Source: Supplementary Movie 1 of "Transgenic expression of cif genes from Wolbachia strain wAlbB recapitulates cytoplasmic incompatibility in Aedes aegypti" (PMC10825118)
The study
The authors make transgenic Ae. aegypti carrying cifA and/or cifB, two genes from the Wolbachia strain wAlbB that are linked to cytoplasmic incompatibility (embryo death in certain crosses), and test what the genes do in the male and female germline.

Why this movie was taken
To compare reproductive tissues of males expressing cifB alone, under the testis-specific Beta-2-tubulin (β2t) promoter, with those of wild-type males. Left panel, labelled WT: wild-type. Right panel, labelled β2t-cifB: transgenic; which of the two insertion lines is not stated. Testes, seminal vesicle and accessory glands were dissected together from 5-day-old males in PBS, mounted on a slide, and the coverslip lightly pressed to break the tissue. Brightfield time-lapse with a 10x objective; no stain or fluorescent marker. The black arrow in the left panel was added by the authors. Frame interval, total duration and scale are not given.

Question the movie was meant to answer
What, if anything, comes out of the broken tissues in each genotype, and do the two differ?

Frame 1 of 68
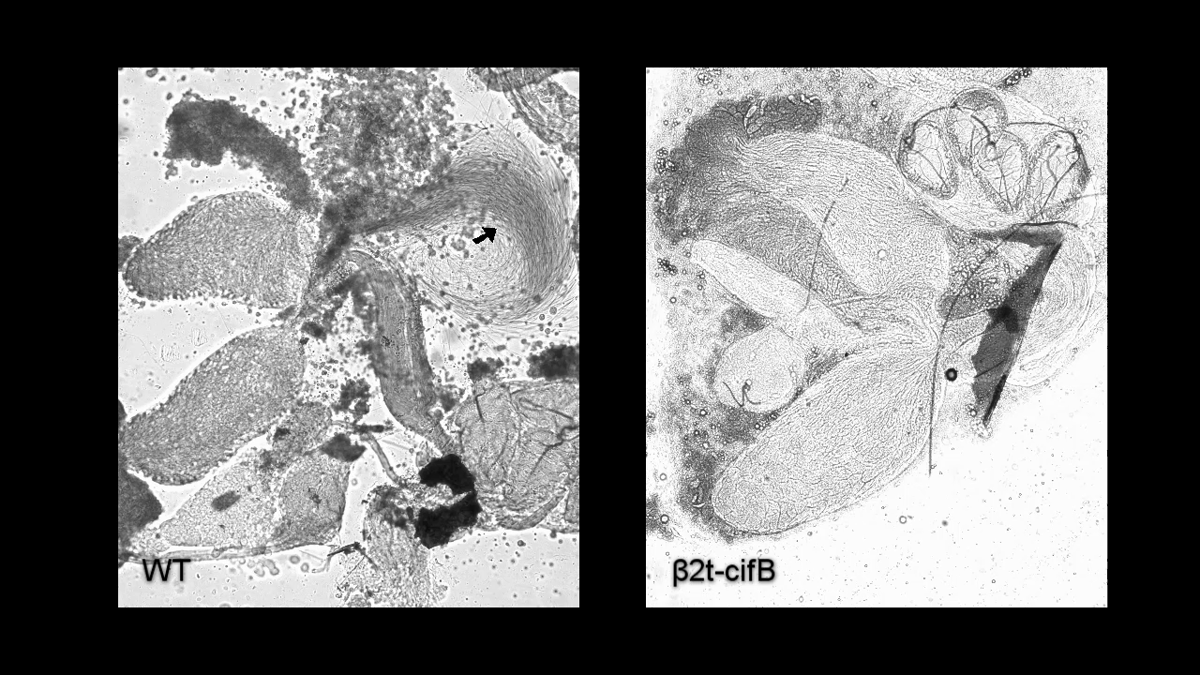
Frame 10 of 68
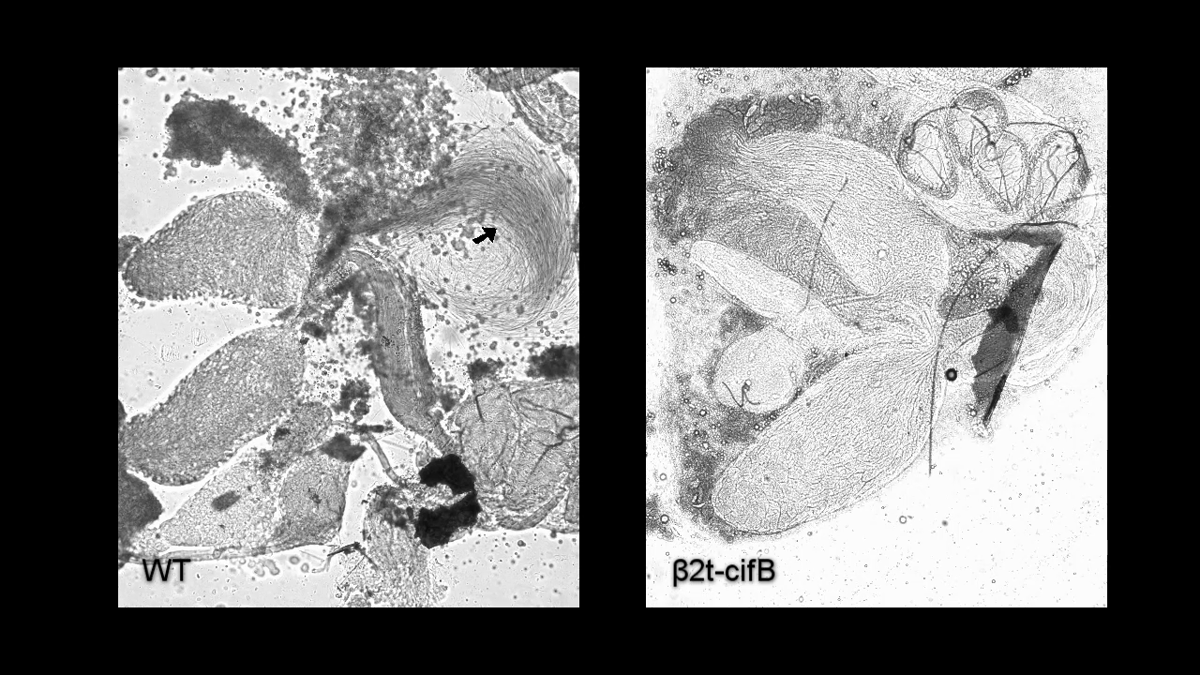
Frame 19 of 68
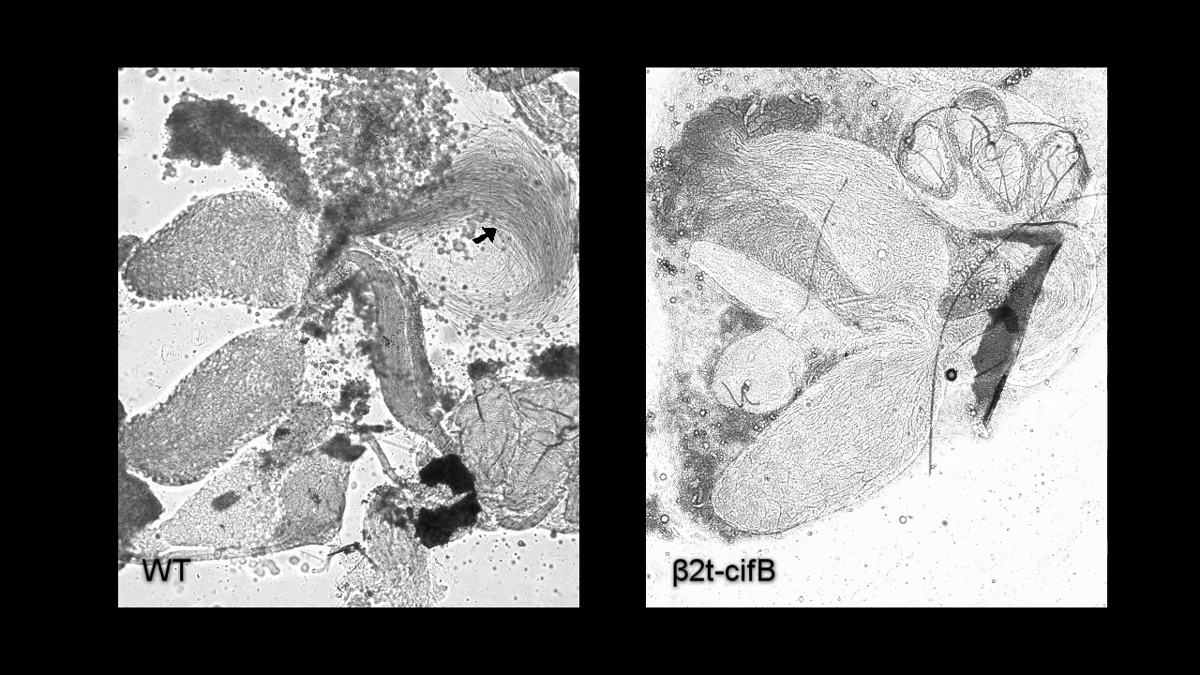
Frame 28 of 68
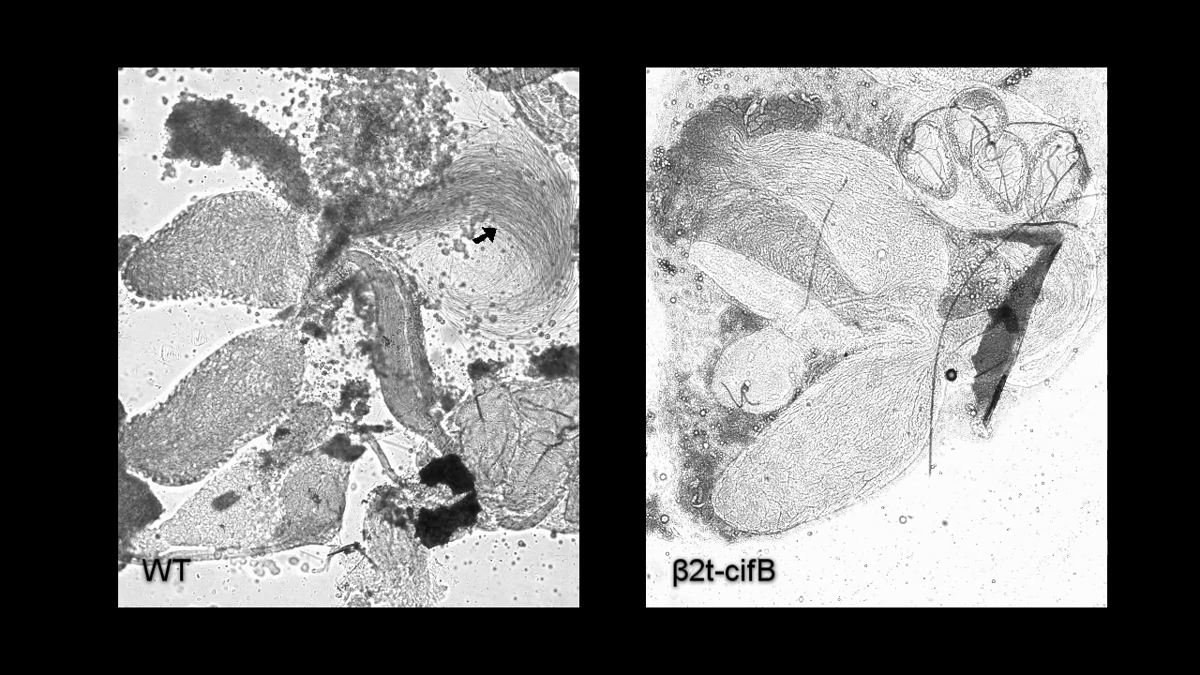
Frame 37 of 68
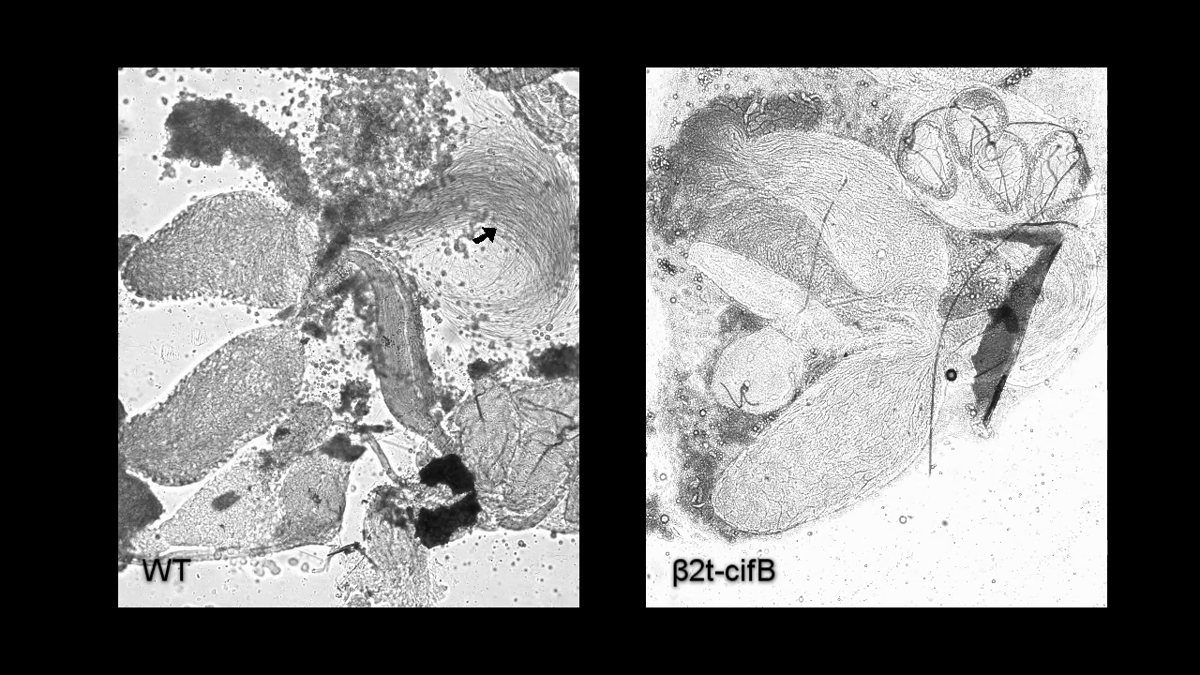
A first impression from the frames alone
An escaping sperm sheaf reorganises into a lasting one-way vortex with nearly closed loops. Seen: at the start a compact dark band curves past the arrow. The band pales and spreads, and by about frames 54-68 finely spaced strands fill the arc and filaments trace nearly closed loops around a quiet centre. Neighbouring organs stay still. Established: dense, aligned active filaments can form collective swirls. Inference: wild-type mosquito sperm may self-organise like an active fluid after release, beyond simply leaking out. Outflow deflected by surrounding debris could also start the turn.

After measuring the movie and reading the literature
Pressed-out mosquito sperm circulate one way from start
In one film of one pressed wild-type male mosquito, sperm stream around a slow core and back in one direction throughout, but the swirl is already there in the first frame, so the film does not show a bundle reorganising itself and cannot tell whether swimming or squeezing drives it.

The test that would settle the mechanism, immotile sperm pressed out in the same geometry with beads and known timing, is not in the movie and cannot be run. What follows is about one squash from one wild-type male.

When the tract is pressed, a dense stream of long sperm leaves a narrow junction, bends clockwise past the arrow and returns beneath a pale core. The circulation is real. Of 84 debris tracks that moved more than 6 px, 82 were clockwise, on all four sides of the core; another 219 tracks moved less. On closed loops 22-24 of 24 points were clockwise in every time window, while a loop on a still organ gave none. Drift is at most 0.2 px. Velocimetry agrees, but with equal cuts it beats frame-shuffled data strongly early (223 against 17 windows) and only modestly in a short late window (186 against 128).

The claimed reorganisation does not hold. The swirl already surrounds the core in frame 1, and tangential order is 0.65 there and 0.51-0.63 later. Only the upper outer arc becomes better ordered, as the band moves outward by about 26 px and thins late. The core and bottom flow slow. Loops are nearly closed in filament direction only; no tracked particle made a full turn, and the best made 111 degrees.

The drive remains open. Crushed accessory glands in the drop, sustained band speed and circulation on closed loops favour some swimming, which I put at 0.55. Against it, seminal-vesicle sperm are reported as mostly inactive, beating could not be resolved, the exit-speed comparison is confounded, and the cifB panel, with no visible sperm, also keeps moving after pressing, though mostly slower: 1 of 525 windows above 1 px/frame against 45 of 368 in the wild-type swirl. Outlet and clumps plausibly set the turn; spontaneous ordering is not shown.

The source paper uses the movie only for release in wild type and not in cifB males. Figs 1-3 and the supplements show no flow; the Reporting Summary yielded no matching text, and Fig. 4, on maternal rescue by its caption, was not opened. The nearest known result is the lasting one-way vortex of concentrated semen in a ring (PMC5095218). What remains new is a mosquito example in free outflow, seen once and with untested cause. Interest is modest.

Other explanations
1. Passive outflow after pressing, turned by debris, with shear-driven recirculation: 0.4. For: fixed source, obstacle-shaped path, slowing, seminal-vesicle sperm mostly inactive, persistent tissue flow in the sperm-free cifB panel. Against: same-sign circulation on closed loops and sustained band speed; far more fast windows in WT (45 of 368 above 1 px/frame against 1 of 525 in cifB, frames 1-22), though preparations and viscosity differ.
2. Elastic uncoiling of a compressed bundle as main drive: 0.15. For: band sweeps outward about 26 px. Against: continuing throughput rather than a decaying recoil.
3. Spontaneous vortex by alignment without geometric guidance (the first reader's strong form): 0.1. For: dense aligned filaments, lasting one-way motion. Against: present at frame 1, order does not rise (0.65 to 0.51-0.63), path follows obstacles.
4. Artefact (drift, focus, encoding, repeats): 0.02. Against: drift <=0.2 px and no repeated frames, still-organ loop, shuffled control.
These overlap and do not sum to one.

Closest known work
Nearest: PMC5095218 (opened). Concentrated fresh semen in an annular chip forms a stable one-way vortex, either handedness, carrying a dust particle and tracers, above a threshold concentration. Same: dense sperm, lasting one-way rotation, carried particles. Differs: non-insect semen, designed ring, many samples with dilution; here one mosquito squash with an outlet. What is left as new is only the species and the free-outflow setting, in one movie.
PMC5908526 (opened): simulated sperm suspensions swirl; cites ram semen swirling and sperm vortices near surfaces.
PMC6898104 (opened): Ae. aegypti sperm mostly inactive in seminal vesicles, rapidly motile in bursa; sperm filmed leaving cracked spermathecae; no vortex in passages read.
PMC9934393 (opened): Culex sperm squeezed from seminal vesicles into PBS; motility needs activation; no collective flow in passages read.
PMC12217529 (opened): Ae. aegypti male tract and sperm structure; no vortex in passages read.
No mosquito sperm vortex found in 10 searches of open titles and abstracts.

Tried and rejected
Single-pair template matching gave almost no usable vectors in the band. A first time-averaged PIV returned no output. Streamline kymographs were too decorrelated for filament speeds. My earlier real-against-shuffled comparison (368 v 49) used unequal cuts; it is replaced by equal cuts in a check, which show weaker late windows. Injected 3 px/frame motion was recovered as 2.7 without noise and 2.3-2.9 with noise, so PIV may read slightly low. Beating was sought and not established. Band-against-exit speed as proof of swimming was rejected: static overlay at the exit. One counter-clockwise 79-degree track was discounted: only 3.6 px of movement beside the centre. Flow up the gap above the band was not pursued.

